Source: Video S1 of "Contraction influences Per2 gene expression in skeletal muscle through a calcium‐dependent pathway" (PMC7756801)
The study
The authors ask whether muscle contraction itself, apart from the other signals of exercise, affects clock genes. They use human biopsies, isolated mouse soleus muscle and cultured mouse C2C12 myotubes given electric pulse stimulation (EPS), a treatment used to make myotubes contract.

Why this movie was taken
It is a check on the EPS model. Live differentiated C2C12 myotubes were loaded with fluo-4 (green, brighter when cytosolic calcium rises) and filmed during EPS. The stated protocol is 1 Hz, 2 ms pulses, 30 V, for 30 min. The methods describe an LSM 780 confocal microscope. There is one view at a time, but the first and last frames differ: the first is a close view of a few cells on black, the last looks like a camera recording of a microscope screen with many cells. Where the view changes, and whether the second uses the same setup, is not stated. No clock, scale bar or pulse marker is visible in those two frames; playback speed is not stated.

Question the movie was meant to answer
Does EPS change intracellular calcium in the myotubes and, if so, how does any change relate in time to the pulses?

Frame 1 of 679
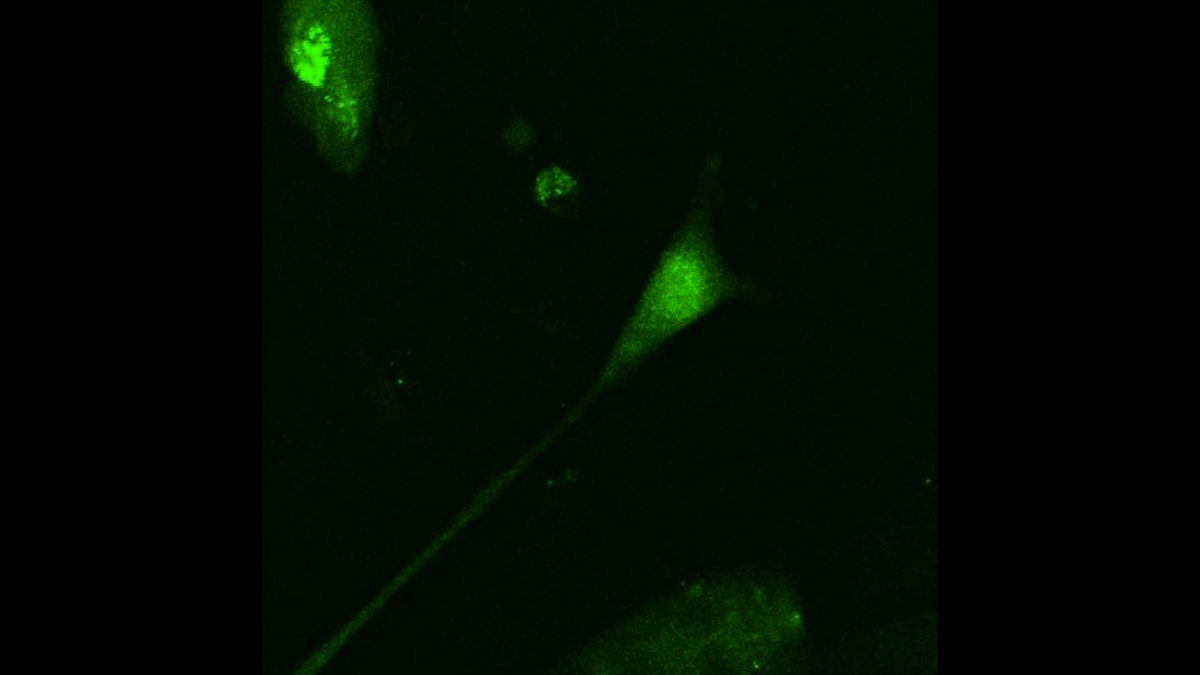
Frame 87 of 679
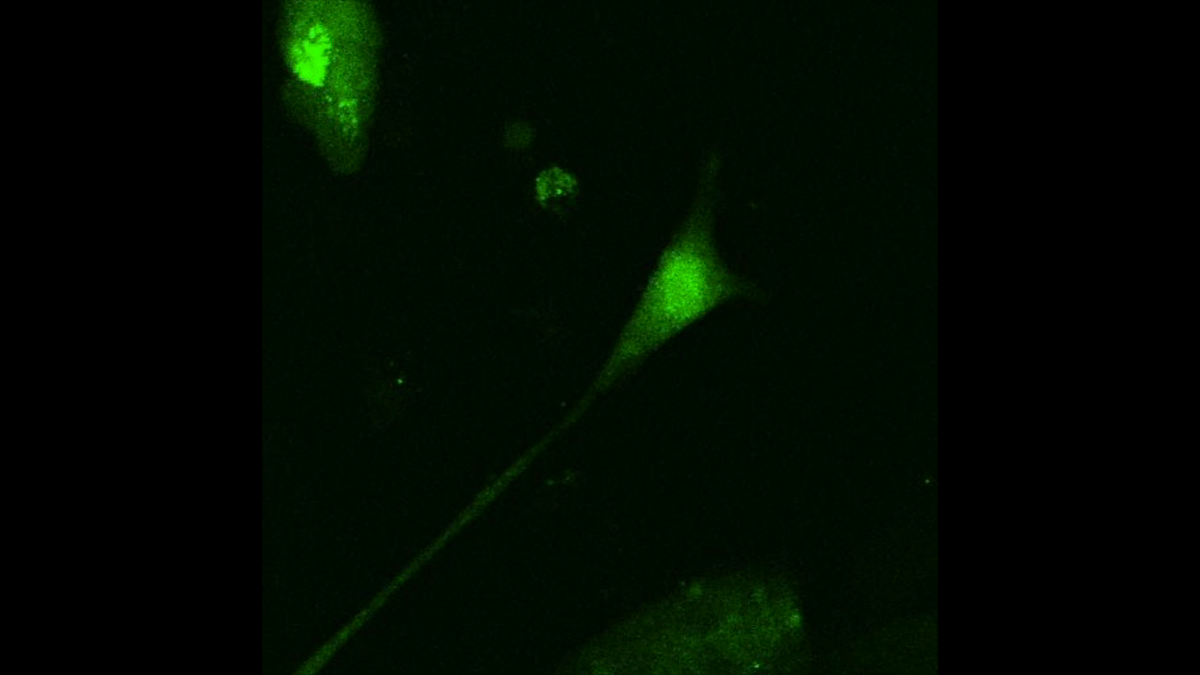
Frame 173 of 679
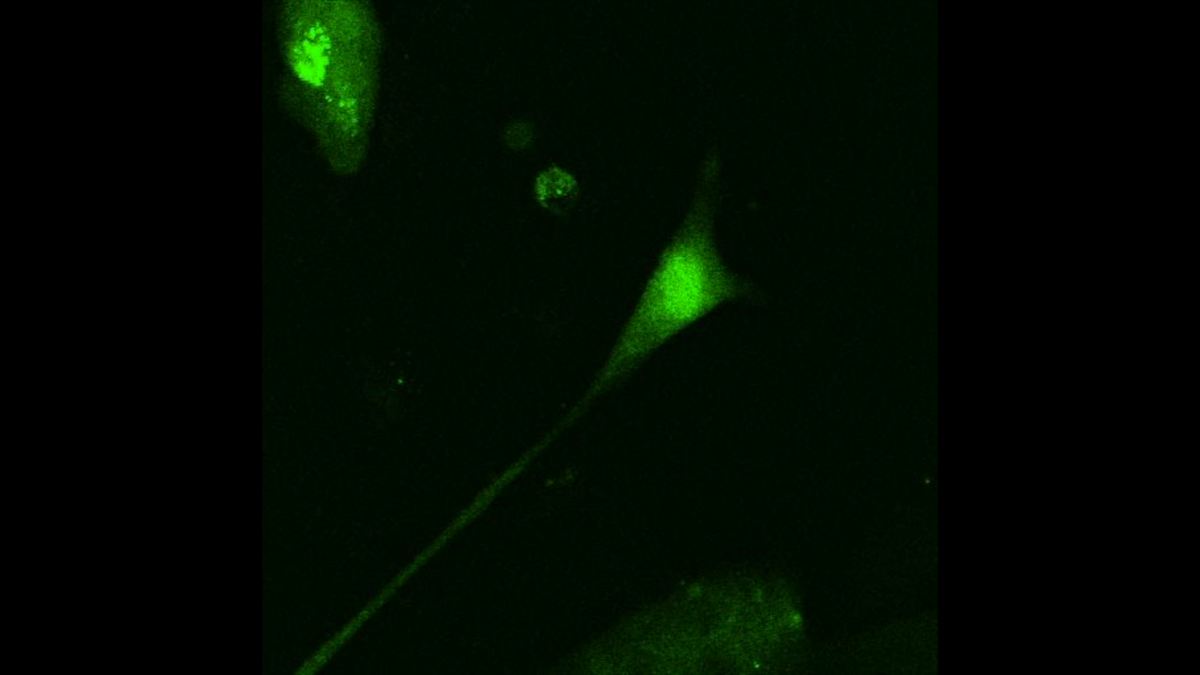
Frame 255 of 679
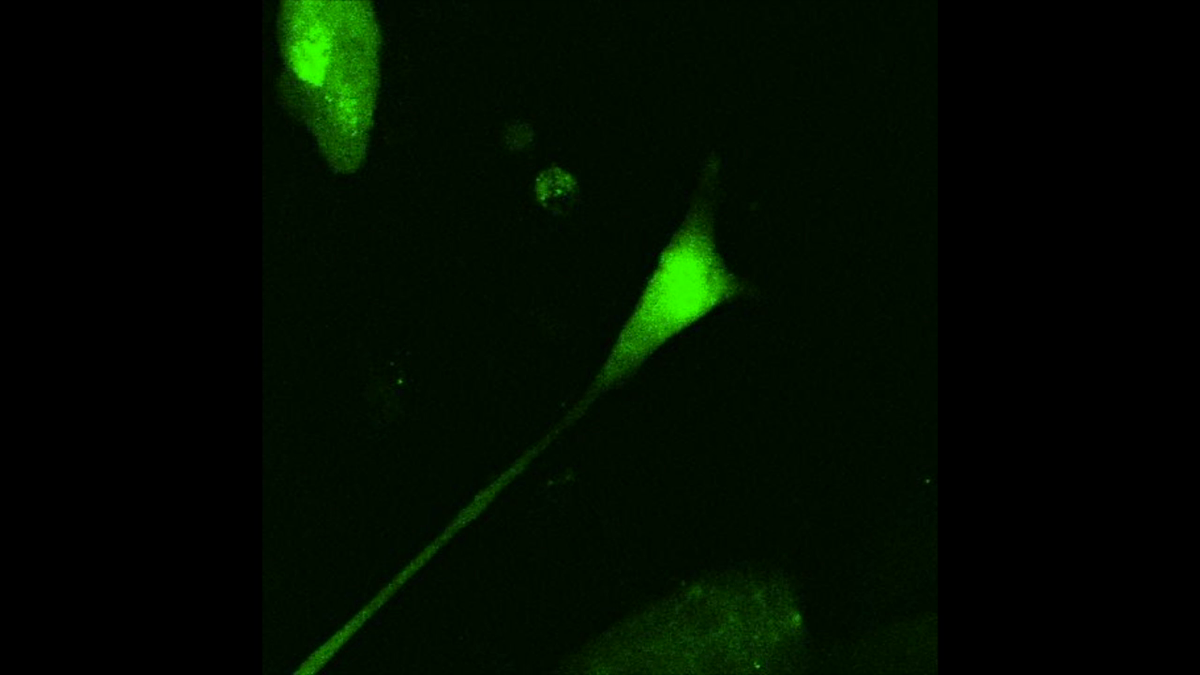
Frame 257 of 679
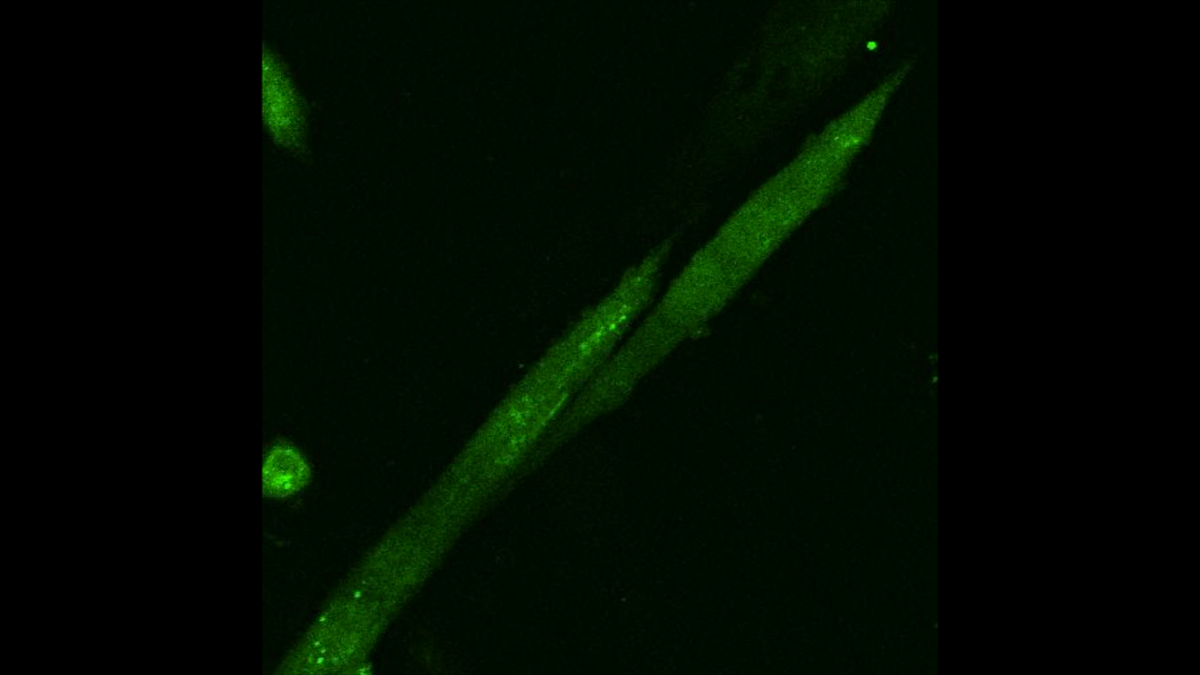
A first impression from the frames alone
Nuclear calcium follows each cytoplasmic release late and clears most slowly. Frames: several scans catch a bright cytoplasmic ring around a darker centre. By the next scan that centre is the brightest part of the cell, and it falls last, losing half its rise in nearly two thirds of a cycle against about one to two fifths in nearby cytoplasm. Cytoplasm on the same scan lines has already peaked, so scan order does not explain the lag. Established: delayed, prolonged nuclear transients occur in paced cardiomyocytes. Inference: the nucleus low-pass filters the beat and spends much of each cycle raised, a possible route from pacing to calcium-dependent transcription and clock genes without force. Dye behaving differently in the nucleus, and display saturation, could exaggerate the decay difference.

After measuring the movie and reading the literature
Calcium dye signal peaks late in likely nuclei
In a few electrically paced cultured muscle cells, the calcium dye brightens first in the cytoplasm and about a tenth of a beat later in oval patches that are probably nuclei, where it also fades later, as is already known for paced heart cells.

Does the nucleus of a paced muscle cell see the same calcium beat as its cytoplasm? This movie suggests a slightly late, smoothed copy, but it has no nuclear stain, calibrated sensor, pulse marker or unstimulated control. Nuclear identity and true calcium are therefore inferred.

In the first view, 60 real scans cover about 14 beats of 4.10 scans each. Only three beats catch the whole cell just after onset with its centre still below the display ceiling. In all three the centre keeps rising into the next scan while cytoplasm on the same rows falls; two are clear and one marginal. A dim centre inside a bright ring is visible. Nine other beats are clipped from the first scan and cannot speak to the lag. It is short: the clipped maximum is approached within about 0.3 scan, or 70 ms if the pulses are 1 Hz.

'Clears most slowly' does not survive. Clipping hides the true peak and delays the apparent half-fall, and the late tails of nucleus and cytoplasm have similar time constants. 'Falls later' is what remains.

The second view is unclipped. Four of four chosen ovals, in two myotubes, peak at 0.12-0.17 of a cycle against 0.04-0.05, and half-fall at 0.39-0.49 against 0.30-0.35. The order holds in held-out scans, though one difference shrinks to 0.46 against 0.41. An automatic search over both views found 13 late regions, all still late in held-out scans. Eight are interior, as nuclei would be, but five touch cell edges or masked areas, and the tips of the central cell are late too. Late signal is therefore not confined to nuclei, and thick interior cytoplasm remains a rival. Motion does not explain the pattern.

Passive exchange through nuclear pores is the simplest account. With fluo-4 at 1 Hz, late and prolonged nuclear transients are already reported and so explained in mouse and rat heart cells. Different dye behaviour in the nucleus could add to the broader fall.

The source paper says only that flashes coincide with pulses; I viewed all five figures and none plots calcium. Ten searches found no skeletal myotube report, so what is new is at most the cell type. The suggested route to clock genes is untested: core minima show no upward trend across 14 beats, and nothing here separates calcium from force. The result is a small, plausible case of a known effect.

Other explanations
1. Clipping makes the slow fall: true in part for view 1 (0.56-0.61 falls to about 0.5, model-based); not the whole cause, since 4 of 4 unclipped ovals still fall later.
2. Raster order: excluded; comparisons share rows.
3. Motion: excluded as main cause; static objects move at most 0.4 px (view 1) and 0.2 px (view 2). The several-pixel shifts first seen on the cell itself reflect its changing brightness pattern (inference). Focus change is not separately tested.
4. Altered fluo-4 behaviour or higher dye load in the nucleus: about 30% as a substantial contributor to the broader fall; a check notes it changes fall kinetics but not time-to-peak. It does not readily explain a late rise.
5. Thick or interior cytoplasm far from release sites, not nuclei: about 20%. Supported by late edges and tips and by early regions lying at cell edges; a nuclear stain would decide.
6. Active nuclear release: about 10%, not testable.

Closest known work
Nearest: PMC4405540 (opened): neonatal mouse ventricular myocytes, 1 Hz, fluo-4 AM line scans, n = 19; nuclear time-to-peak and half-decline later than cytoplasm, attributed to passage through nuclear pores. Same effect, dye and rate; differs in cell type. PMC6373492 (opened): rat ventricular myocytes, 1 Hz, fluo-4, delayed nuclear transient with slower fall, mainly passive diffusion limited by SERCA. PMC3534077 (opened): C2C12 at 1 Hz with Fluo-8, synchronized transients at five arbitrary points; passages read make no nuclear comparison. PMC4545874 (opened): slow calcium decay in human myotubes (888 ms); passages read contain no nuclear calcium analysis. PMC1950097 (listing only): somatic calcium generates nuclear transients in hippocampal neurons. What is left as new: only the cell type, paced C2C12 myotubes. Ten searches of open titles and abstracts found no such report, which does not exclude older skeletal work.

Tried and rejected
Raw half-times in view 1 rejected as a measure of nuclear decay because the core is clipped. Late-tail time constants, a clipping-free test, showed no compartment difference: against 'clears most slowly'. First held-out folding had zero-filled empty bins; its half-times are discarded, its phase delays kept, and kernel folding replaces it. Top-left cell fold has row-sampling ripple; half-times not used. Split-half correlation of the whole view-2 delay map is only 0.38. The four ovals were first chosen by eye from the delay map; the automatic search recovers ovals at all four places but also 5 of 13 late regions that are not interior. The random-disc null is not clean because discs may overlap islands, and 6-9% equal the smallest chosen delay. Delay correlates weakly with brightness (0.27). The filmed-screen segment was not used.

